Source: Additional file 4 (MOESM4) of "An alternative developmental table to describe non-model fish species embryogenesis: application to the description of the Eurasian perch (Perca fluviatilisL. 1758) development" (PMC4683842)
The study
The authors describe Eurasian perch development from fertilization to first oral feeding at 13 °C, using live microscopy, time lapse and histology, with particular attention to the visual and digestive systems.

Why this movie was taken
It is part of the description of the digestive system in living animals. It shows the region of the rectum (posterior intestine) of one transparent perch embryo in transmitted light, in a single panel. No treatment, stain or fluorescent marker is mentioned; dark colour is natural pigment or optical contrast. The recording is stated to be in real time, at 14 images per second. The embryo's exact age, the magnification and the scale are not given for this movie, and no clock or scale bar is visible in the frames supplied.

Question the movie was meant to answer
What activity, if any, can be seen in the posterior intestine of a living embryo, and where?

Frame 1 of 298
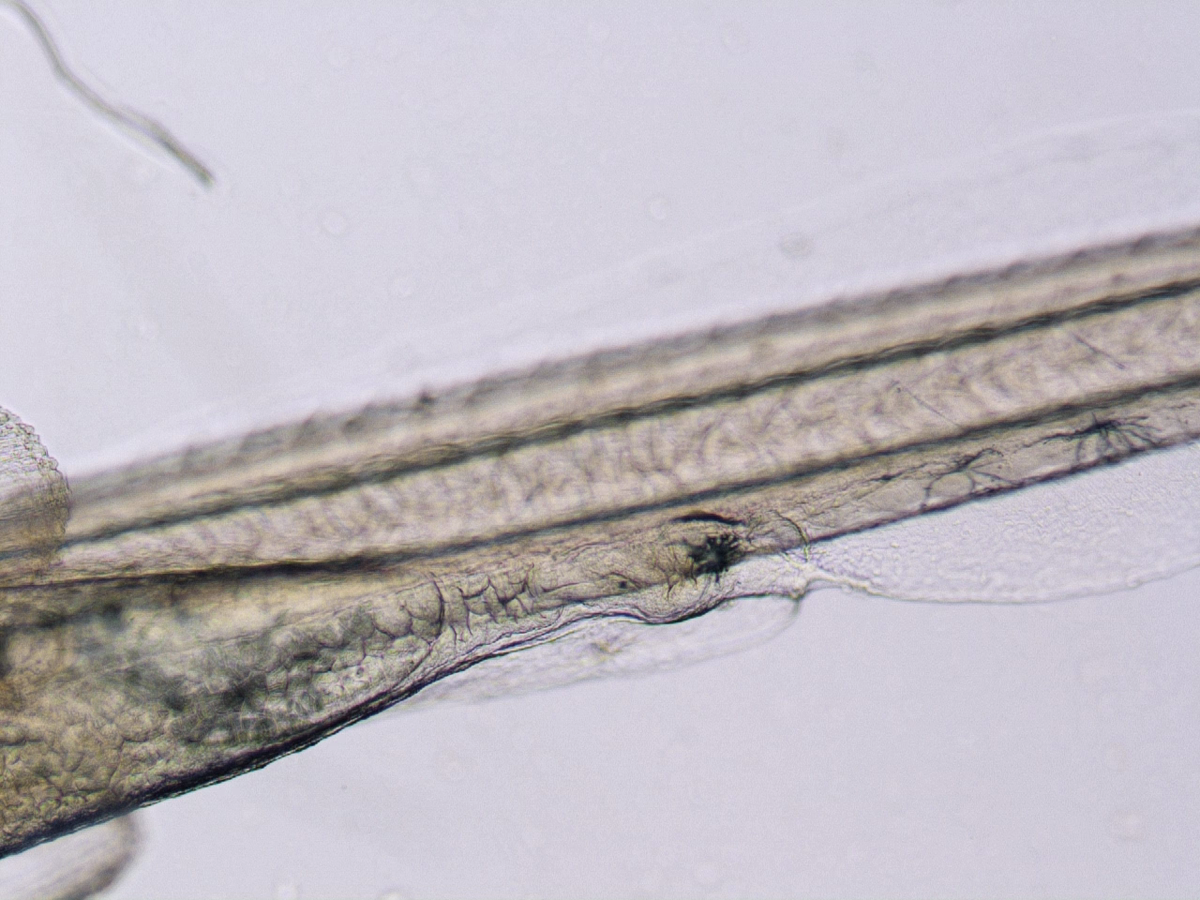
The posterior intestine of this perch embryo is a tube of epithelium that narrows beneath the body axis and ends at the vent, in the notch where the ventral finfold is interrupted, with the postanal tail beyond. Above it lies the axis, in which the broad, textured band is probably the notochord, with the spinal cord dorsal to it and trunk muscle overlying both.

In young fish, smooth muscle around the gut epithelium generates contraction waves before feeding, and in zebrafish the earliest ones do not need enteric neurons [PMC5319669]. In older, fed zebrafish larvae, waves at the rectal end run both ways, more often toward the head than toward the vent [PMC11611181]. The real-time recording can therefore test whether this segment is already motile, where movement arises and which way it travels.

The rectum already has a shape that suggests contraction: its ventral outline, which may include thin body wall, is indented a short distance ahead of a compact melanophore and bulges beneath that cell. Farther forward, closely spaced transverse folds cross the gut. These could be standing mucosal folds or part of a contraction; one frame cannot separate them. The branched melanophores of the ventral tail are landmarks independent of the gut. The compact melanophore lies against the rectum and may move with it.

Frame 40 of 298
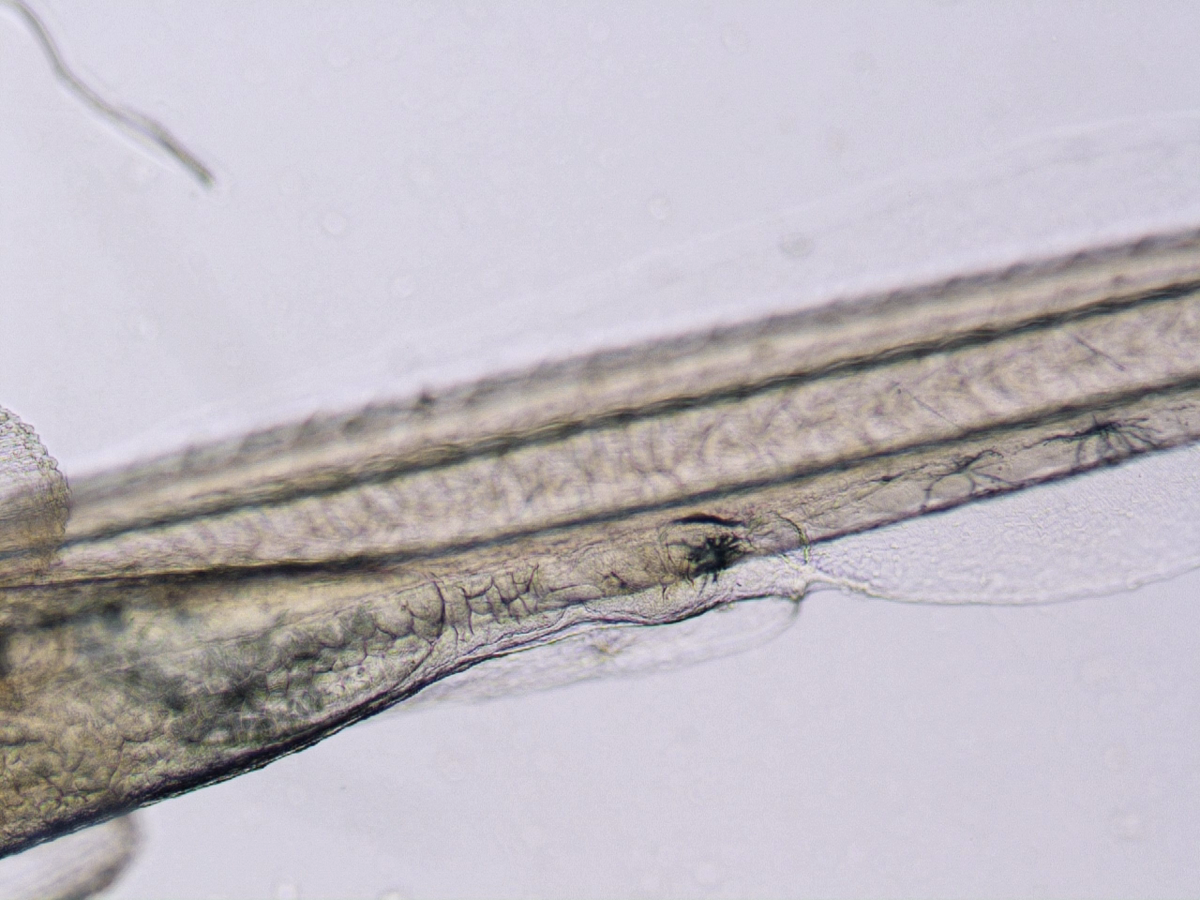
The rectal wall is already motile: the indentation ahead of the compact melanophore lets go steadily over these 2.8 s. The ventral outline there moves outward, while the outer edge of the bulge beneath the melanophore hardly moves, so the contour smooths mainly because the pinch relaxes. The axis and tail shift much less than the gut folds, so a trunk twitch or drift does not explain it.

The likeliest cause is circular smooth muscle relaxing at the pinch, either in place or because a contraction is moving on. Pressure from fluid in the lumen could also push the wall out, and neither muscle nor flow is directly visible.

The folds on either side also move along the gut. Those just ahead of the melanophore creep toward the head, while the transverse folds farther forward keep their form but are carried slightly toward the vent, so the two groups approach each other across the relaxing stretch. Longitudinal muscle or elastic recoil could draw them together. Because the forward folds move without losing their pattern, they are probably standing mucosal folds. One relaxation does not establish a wave's direction or rhythm.

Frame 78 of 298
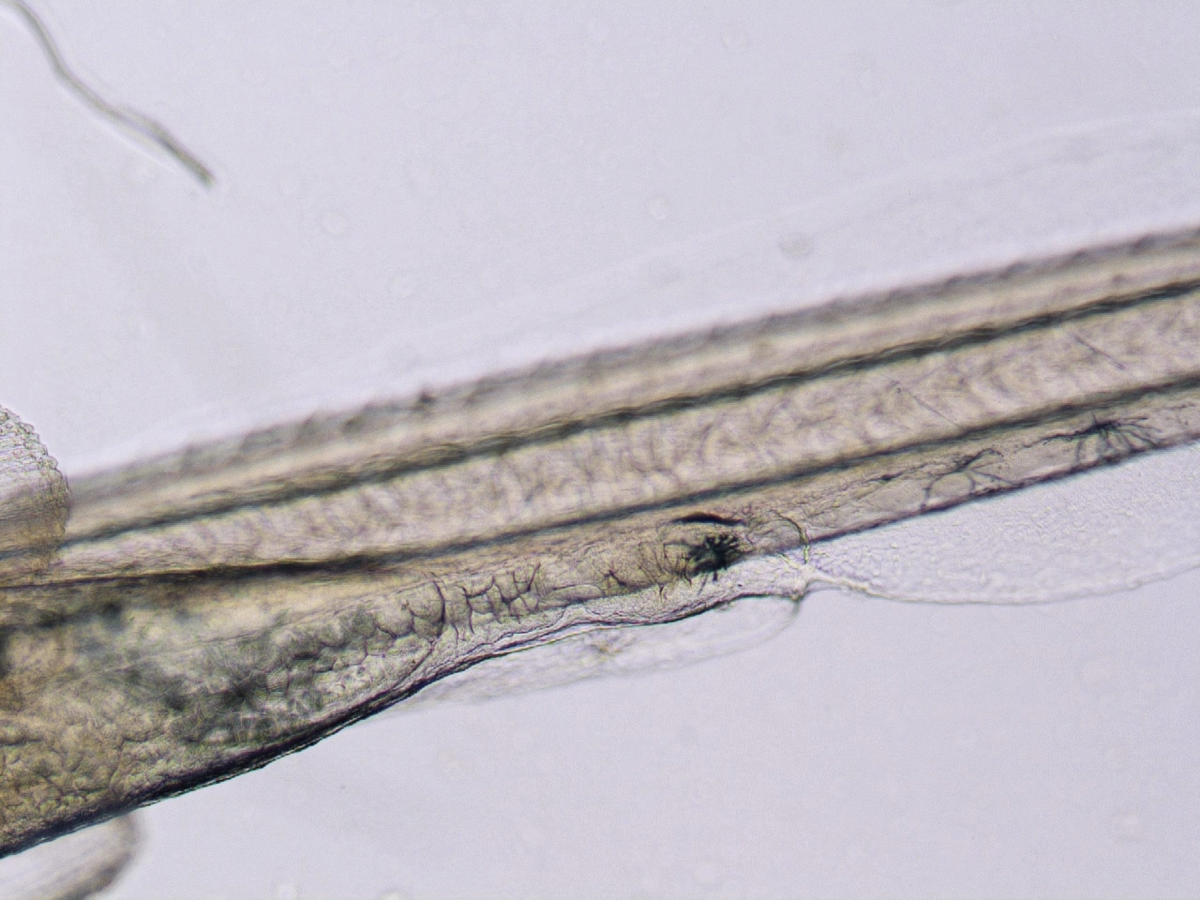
The rectum stays in a quieter phase over these 2.7 s. The indentation ahead of the compact melanophore finishes most of its relaxation, leaving a smoother ventral outline. The curved folds beside the melanophore become more distinct as they continue to creep toward the head, more slowly than before, while the standing folds farther forward slow and come nearly to rest after their small shift toward the vent.

The wall is probably settling after the earlier contraction, perhaps with weak longitudinal tone gathering the mucosa between the two groups of folds. A slight change in the wall's depth relative to the focal plane could also sharpen the folds. The axis and tail move only very slightly, so the gut itself accounts for the drift.

No new constriction appears and nothing visibly leaves the vent. The pause suggests intermittent rather than continuous contraction, but the direction remains open.

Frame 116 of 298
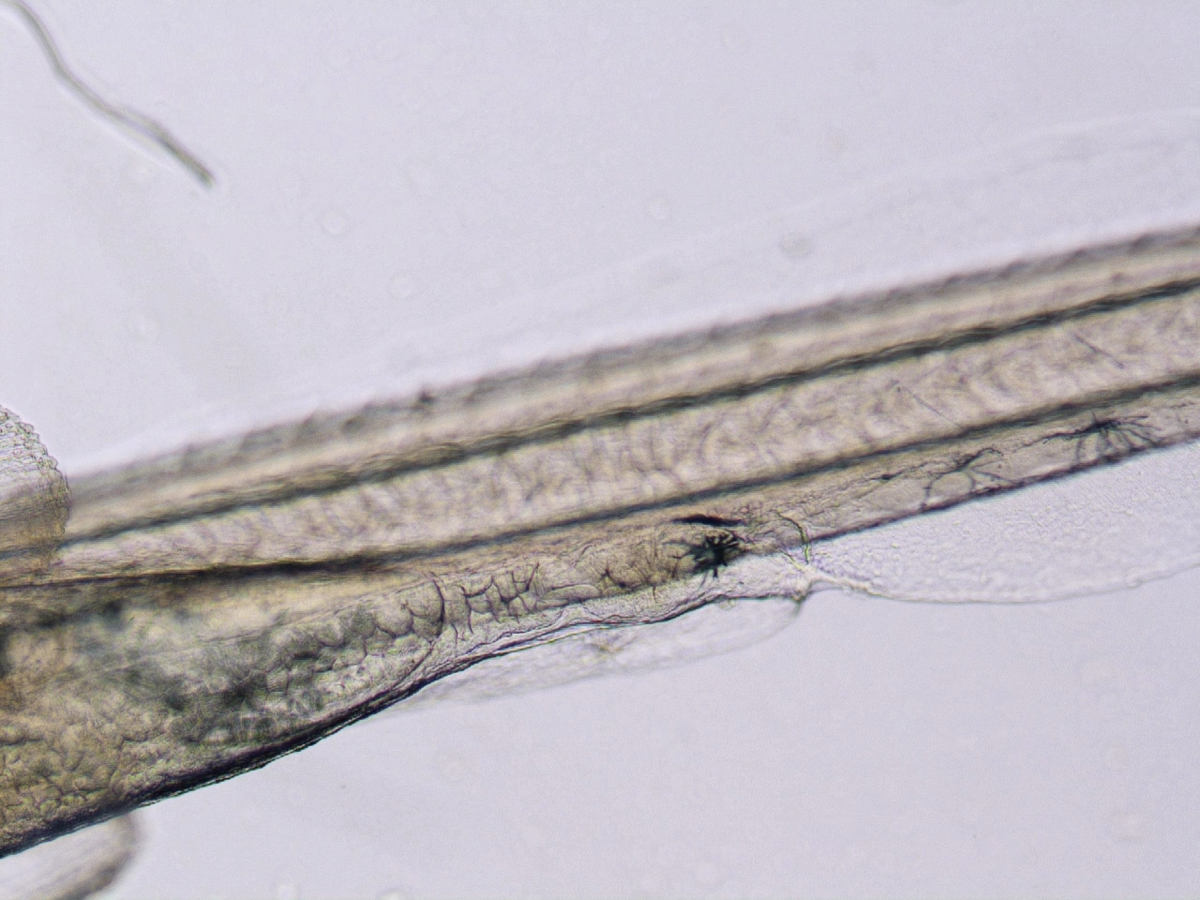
A new constriction begins beneath the compact melanophore in about the last second of this 2.7 s interval. The ventral outline there starts to lift inward, while the pigment streak on the dorsal side of the rectum starts to move ventrally. The two sides approaching each other at one level is what a tightening ring of circular muscle would produce, although the muscle itself is not visible.

The mucosa just ahead responds at once. Its curved folds, distinct and slow-moving through most of the interval, now move faster toward the head and bunch into a denser, more compact mass. The standing folds farther forward have only begun to reverse their slight drift toward the vent. On the other side of the constriction, the tissue near the vent begins to swell a little and shift toward the tail.

Displacement away from the melanophore on both sides suggests that the squeeze starts there. The axis and tail shift far less than the folds. The vent shows no clear opening or passage of material, and it is too early to see whether the constriction stays put or spreads.

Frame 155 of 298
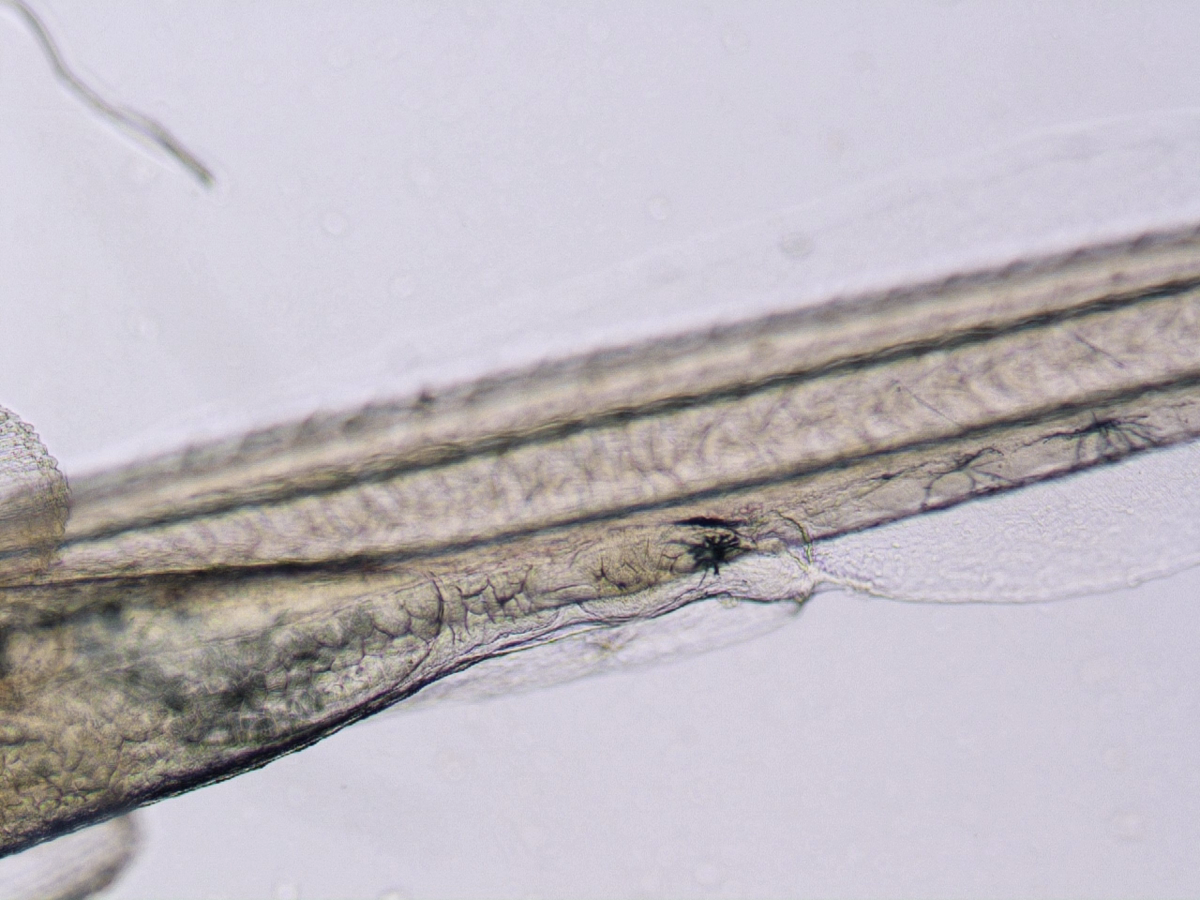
The constriction beneath the compact melanophore deepens and spreads toward the head over these 2.8 s. The inward lift of the ventral outline starts at the melanophore and reaches progressively more anterior rectum, so the wave travels away from the vent. The dorsal pigment streak is now drawn as far ventrally as the earlier squeeze began to take it, which fits a circular contraction rather than a dent in the ventral wall alone.

The mucosa ahead of the constriction is pushed or pulled toward the head and packed into an oval mass. The distance between marked folds there is about 30% shorter than at the start of the recording. The standing folds farther forward now follow toward the head as well, but have moved less so far.

Behind the constriction, the clear tissue next to the vent swells and the vent notch shifts ventrally and toward the tail. Fluid displaced against a closed vent could fill it; shortening or bending of soft tissue could look alike. No outflow is visible. The axis barely moves, so the moving constriction belongs to the gut and its thin ventral covering.

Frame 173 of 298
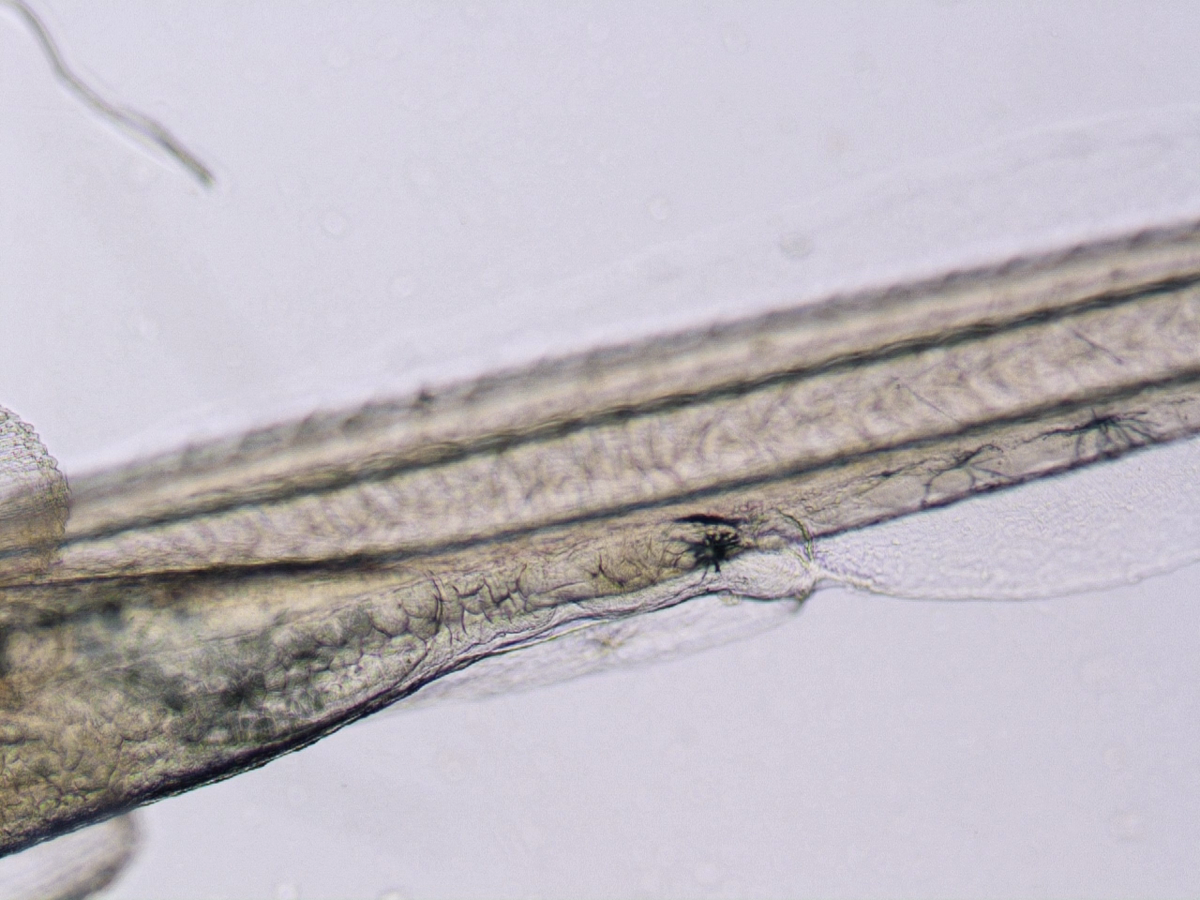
The constriction continues toward the head over these 1.3 s: the ventral outline now lifts well ahead of the compact melanophore, about halfway to the standing folds, while it stays drawn in beneath the melanophore. This supports a retrograde contraction, with circular muscle recruited progressively away from the vent, although the muscle is not visible.

The standing folds farther forward make their clearest move so far, sliding together toward the head. The compact mucosal mass near the melanophore has stopped advancing and only begins to ease back. Displacement has therefore passed from the terminal rectum to more anterior gut, as expected if the mechanical disturbance is moving forward. The clear swelling next to the vent is held and nothing visibly leaves it.

The postanal tail also tilts dorsally, its axis and melanophores shifting together. Weak trunk muscle activity or passive settling could do this. The tilt is smaller near the rectum and mainly displaces tissue dorsally, so it does not explain folds sliding lengthwise or an outline that changes at successive positions.

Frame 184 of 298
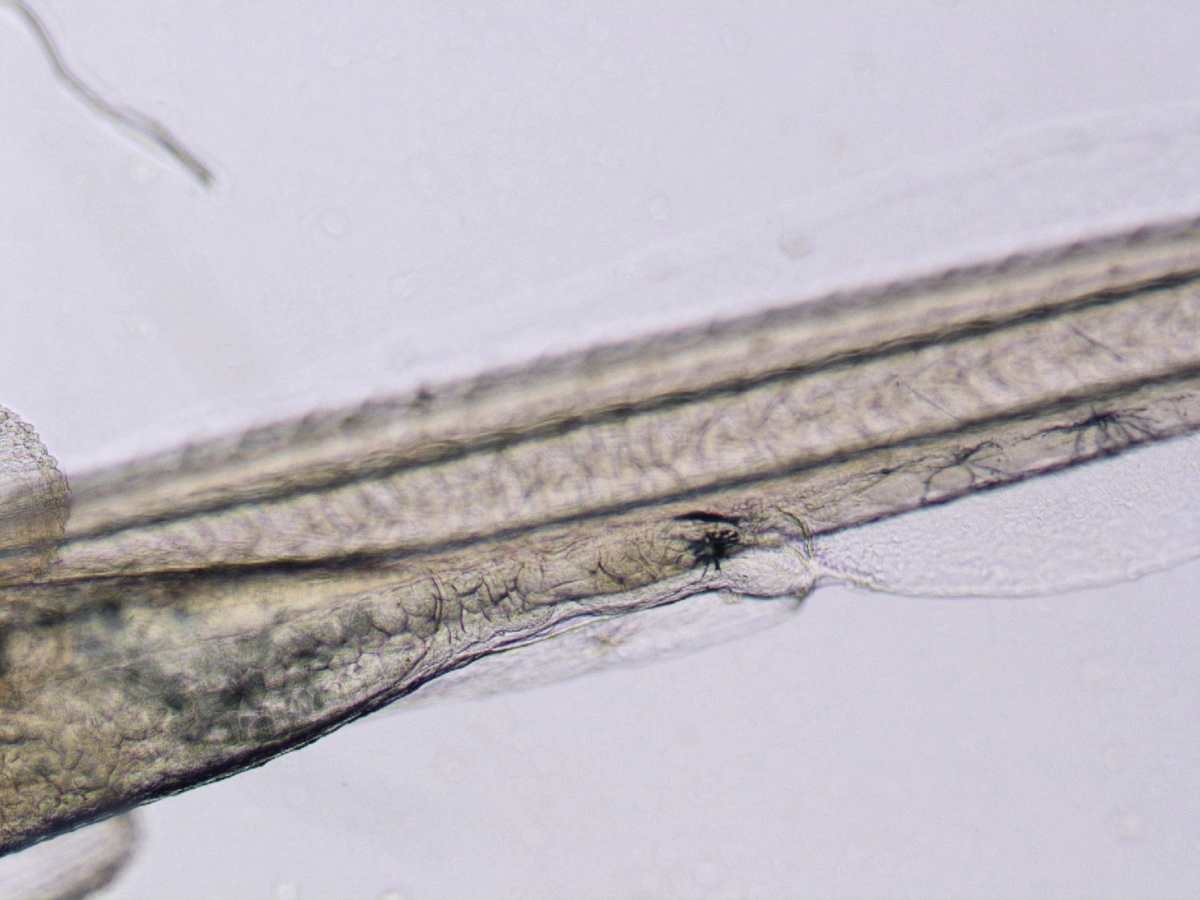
The rectum holds its constricted state through these 0.8 s, as the squeeze beneath the compact melanophore reaches about its greatest depth and the lifted outline extends forward from it. The compact mucosal mass keeps its form but eases slightly toward the vent, while the standing folds farther forward continue toward the head, more slowly. The terminal and anterior gut are therefore now moving in opposite directions, with the anterior part lagging.

That lag fits a contraction whose leading edge has moved forward while its vent-side part is close to relaxing. Elastic coupling along the gut could add to it. The swelling next to the vent is maintained rather than growing, with fine lines in it converging on the notch. They may be folds of the anal canal stretched around retained fluid. No outflow is seen.

The postanal tail continues its dorsal tilt, carrying its melanophores and ventral finfold together. This is probably weak trunk muscle activity or passive settling. The tail moves as one piece, whereas the gut deforms from place to place.

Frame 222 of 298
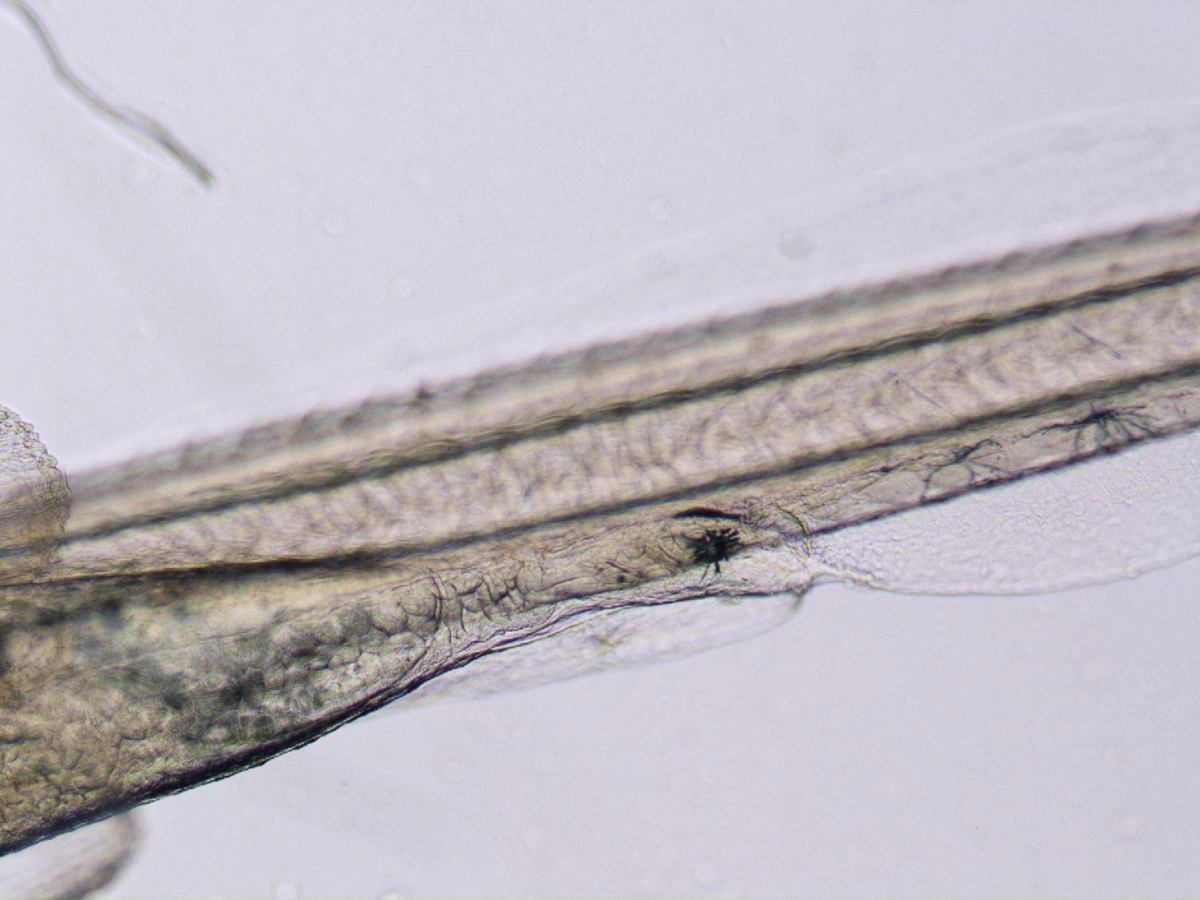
The terminal rectum relaxes from its vent end while the contraction persists farther forward. Beneath the compact melanophore the ventral outline begins to return outward late in these 2.7 s. Ahead of it, the outline reaches its deepest lift at successively later moments toward the head. With the melanophore end letting go and the forward end still drawn in, the ventral wall becomes a nearly straight slope.

The mucosa makes its fastest movement of the recording: folds that had been packed toward the head swing back toward the vent almost to their starting positions, and the compact mass opens into looser, oblique folds. Circular muscle has probably released at this level, letting elastic recoil or returning fluid unfold the lining. The standing folds farther forward reach their farthest headward position about a second into the interval, some 3 s after the terminal folds did, and have only started back.

The swelling next to the vent subsides. Fluid may have moved forward into the relaxing rectum or escaped unseen, since clear fluid would be hard to detect. The tail finishes most of its tilt early and then stays nearly still, so it does not cause the later fold movement.

